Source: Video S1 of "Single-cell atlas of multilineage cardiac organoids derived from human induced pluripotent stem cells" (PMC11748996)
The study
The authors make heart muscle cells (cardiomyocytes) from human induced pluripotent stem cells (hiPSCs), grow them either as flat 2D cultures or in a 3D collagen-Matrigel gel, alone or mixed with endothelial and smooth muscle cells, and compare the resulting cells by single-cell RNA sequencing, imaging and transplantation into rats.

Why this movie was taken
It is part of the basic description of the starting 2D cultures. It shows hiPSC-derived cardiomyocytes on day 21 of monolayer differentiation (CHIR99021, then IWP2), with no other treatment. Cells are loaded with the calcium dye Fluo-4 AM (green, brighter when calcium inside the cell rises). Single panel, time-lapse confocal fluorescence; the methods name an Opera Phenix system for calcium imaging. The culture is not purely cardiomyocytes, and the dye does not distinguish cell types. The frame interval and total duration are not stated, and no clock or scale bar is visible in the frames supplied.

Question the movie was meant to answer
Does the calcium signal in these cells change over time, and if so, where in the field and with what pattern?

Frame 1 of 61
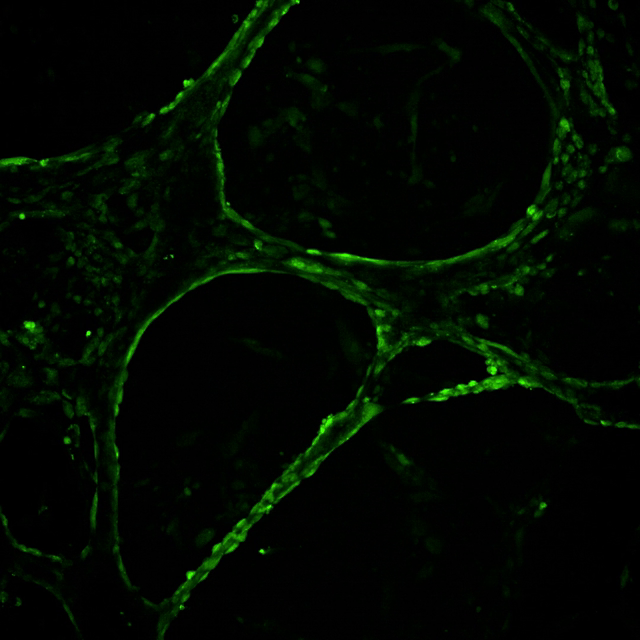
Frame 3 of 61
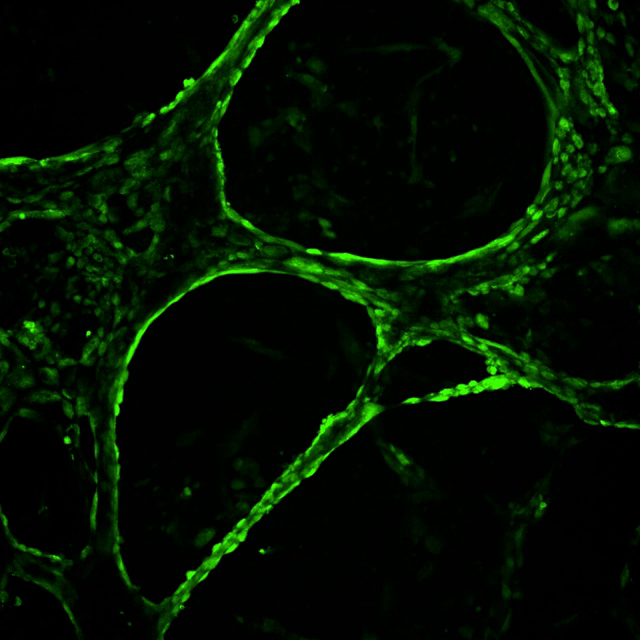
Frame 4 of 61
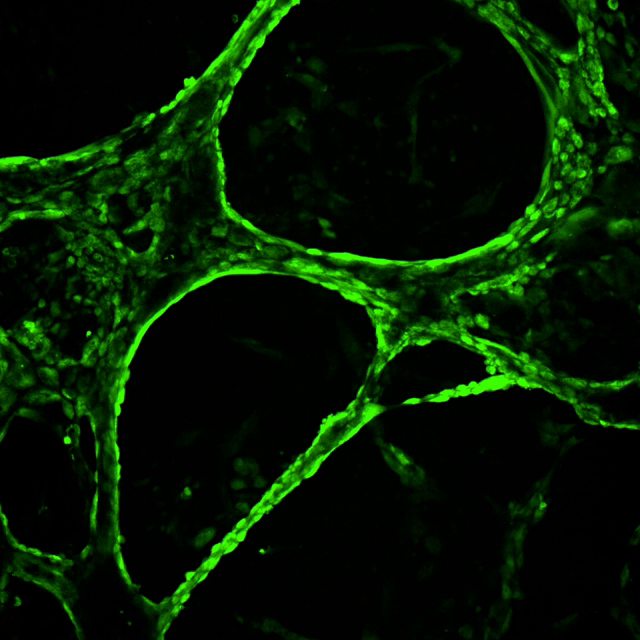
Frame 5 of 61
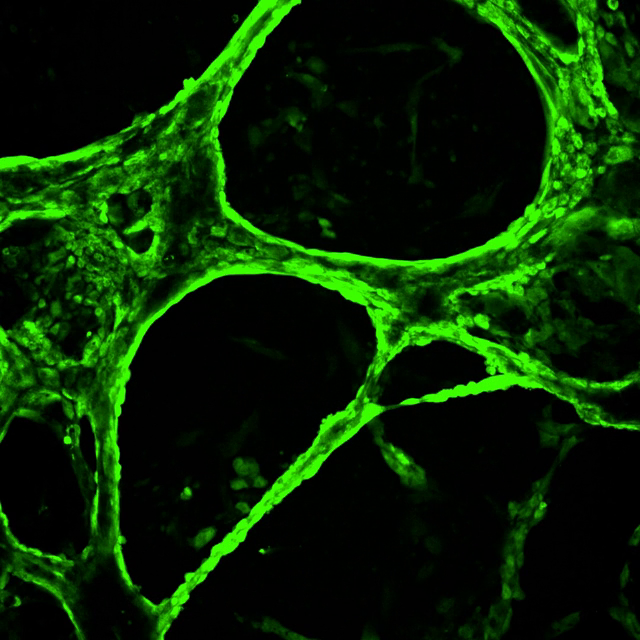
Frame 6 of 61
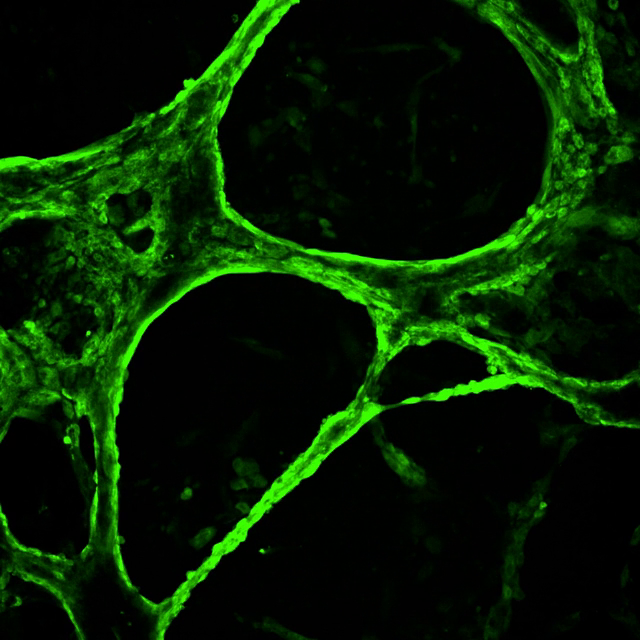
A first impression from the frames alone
The network's calcium climbs over several frames and collapses in one, probably a real transient sampled backwards. Seen in frames: in three successive cycles Fluo-4 rises gradually (1-5, 8-12, 15-19) and falls within one or two frames (6-7, 13, 20). Notes: signal above rest roughly doubles per frame until near the top. Established: cardiomyocyte transients usually rise quickly and decay slowly, roughly exponentially. Inference: each frame probably catches a slightly earlier phase of a regular beat, so the climb is a decay read in reverse. If the slip is about one seventh of a beat per frame, halving per slip implies a decay time constant of about one fifth of the beat period, a prediction that does not need the frame interval. It matters because rise, decay or rate read directly from this video would be wrong.

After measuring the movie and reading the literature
Heart-cell calcium beats probably shown backwards by slow sampling
In this movie of beating human heart cells, calcium seems to climb slowly and vanish suddenly in all eight cycles, probably because pictures were taken slightly less often than a whole number of beats requires, so the beat plays in reverse, but the true frame interval needed to prove this is not available.

Two tests that would settle this are missing. The frame interval is not stated, and my movement test failed its control. In file order the cords appear to move ahead of calcium in eight of eight cycles, but synthetic movies in which movement follows calcium exactly give the same loop, and the real excess is indistinguishable from zero. I therefore do not use contraction as an arrow of time.

What is seen: in eight of eight cycles the beating network brightens over 5-7 frames, roughly doubling above rest each frame, then collapses within one or two. It holds in unsaturated pixels. A cardiomyocyte calcium transient normally rises fast and falls slowly, so this looks inverted. The observation is confirmed.

What speaks for reversed sampling: in the same frames, cells outside the cords have slow calcium events of their own, and 12 of 12 complete ones rise faster than they fall (the largest step is upward in 12 of 14). Field drift decelerates in file order. The file therefore probably runs forward, while the network looks reversed. As the apparent period lengthens from 6.6 to 8.4 frames, the climb stretches with it, and a phase-folded waveform fits better than a fixed one. A frame interval slightly short of a whole number of beats would produce all this. In Video S2, 61 sites are skewed towards fast rise and 6 the other way, of 108.

What speaks against it: the axis of Fig. 1E implies about three frames per second. If true, a beat per frame means about 156 per minute and a 74 ms decay, above the published range for hiPSC clusters. S2's rates also fit that speed, if the interval was shared. Aliasing needs beats regular to about half a percent or better, while the published mean variation is 3%, slow drift included. Playback time on the axis would remove the first objection; I could not test it.

I put reversed aliasing at about 0.7, a genuine slow rise at 0.15 and a reversed stack at 0.1. The cause is inferred, for this one movie only.

The paper plots this trace in Fig. 1E and says only that influx is rhythmic. Fig. 3C has a similar-shaped 2D trace, used to argue that organoids beat faster; whether it is aliased is untested. Aliasing in beating-heart imaging is known (PMC7720908). What remains is a caution: rise, decay and rate should not be read from this movie until the frame interval is known.

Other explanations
A. Real slow rise and abrupt fall, adequately sampled (about 0.15). For: fits Fig. 1E's axis as printed; needs no extreme regularity; Fig. 3C's 2D trace has the same shape. Against: opposite to established cardiomyocyte kinetics; opposite in 61 against 6 skewed sites of S2 (a different preparation); climb time scales with period. The movement test does not decide it.

B. Stack or file reversed, adequately sampled (about 0.1). For: with Fig. 1E's axis gives a plausible 2.5 s beat and about 0.5 s decay with ordinary jitter (period residual 0.9%). Against: 12/12 complete non-network events run forward and drift decelerates; the fixed-shape fold is worse. Fig. 1E has the same frame order, so a reversal would have to predate both.

C. Saturation, display, bleaching or focus (<0.02). Against: unsaturated pixels show it, eight steady repeats, and non-network cells in the same frames do not.

D. Cells out of phase (<0.02). Left-right differences exist on collapse frames but cannot make a 6-frame ramp and a 1-frame fall.

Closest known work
Nearest: PMC7720908 (opened in passages). Same: directly sampled beating-heart images are subject to temporal aliasing, and apparent motion then cannot be trusted (zebrafish heart). Differs: no hiPSC calcium transients and no inference from a published movie. What is left as new is only the application to this movie and to Fig. 1E.

PMC6079295 (opened in passages): phase-folds calcium frames of beating mouse heart with an ECG; same folding idea, deliberate and referenced.

PMC5754453 (opened in passages): Fluo-4 plus motion in iPSC-CMs; contraction begins after calcium (163 +/- 132 ms), though motion sometimes falls earlier than calcium. I could not apply it here because my movement test failed its control.

PMC6773847 (opened in passages): hiPSC clusters beat at 0.78-1.92 Hz, mean CV 0.030; counts against aliasing at Fig. 1E's axis.

PMC9676373 (opened in passages): hiPSC-CM calcium kinetics; background only. 

PMC5944013 (opened): no passage on frame rate or aliasing.

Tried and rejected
Movement as an arrow of time: first looked decisive (8/8 cycles; lag -0.03 cycle, CI -0.08 to -0.01) but intensity-driven synthetic movies reproduce the loop. A likely reason (inference) is that one or two collapse samples cut a chord across a curved relation, plus regional calcium delay. Per-patch version was also weak (51-70% of patches negative).

First slow-event detector, contaminated by cord pixels: of 11 events, 6 rise faster, 3 slower, 2 tie. Eight sites picked by eye gave 8/8; an automatic selection away from cords replaced both: 12/12 complete, 12/14 by largest step.

Bleaching could not date the file. S2 could not fix the frame interval; its many sites at 2-5 frames per beat would fit about 3 frames/s if the interval were shared, which counts against aliasing in S1. Collapse-frame maps cannot give direction without a known pacemaker. Eight literature searches found no report of this in comparable hiPSC movies; titles and abstracts only.

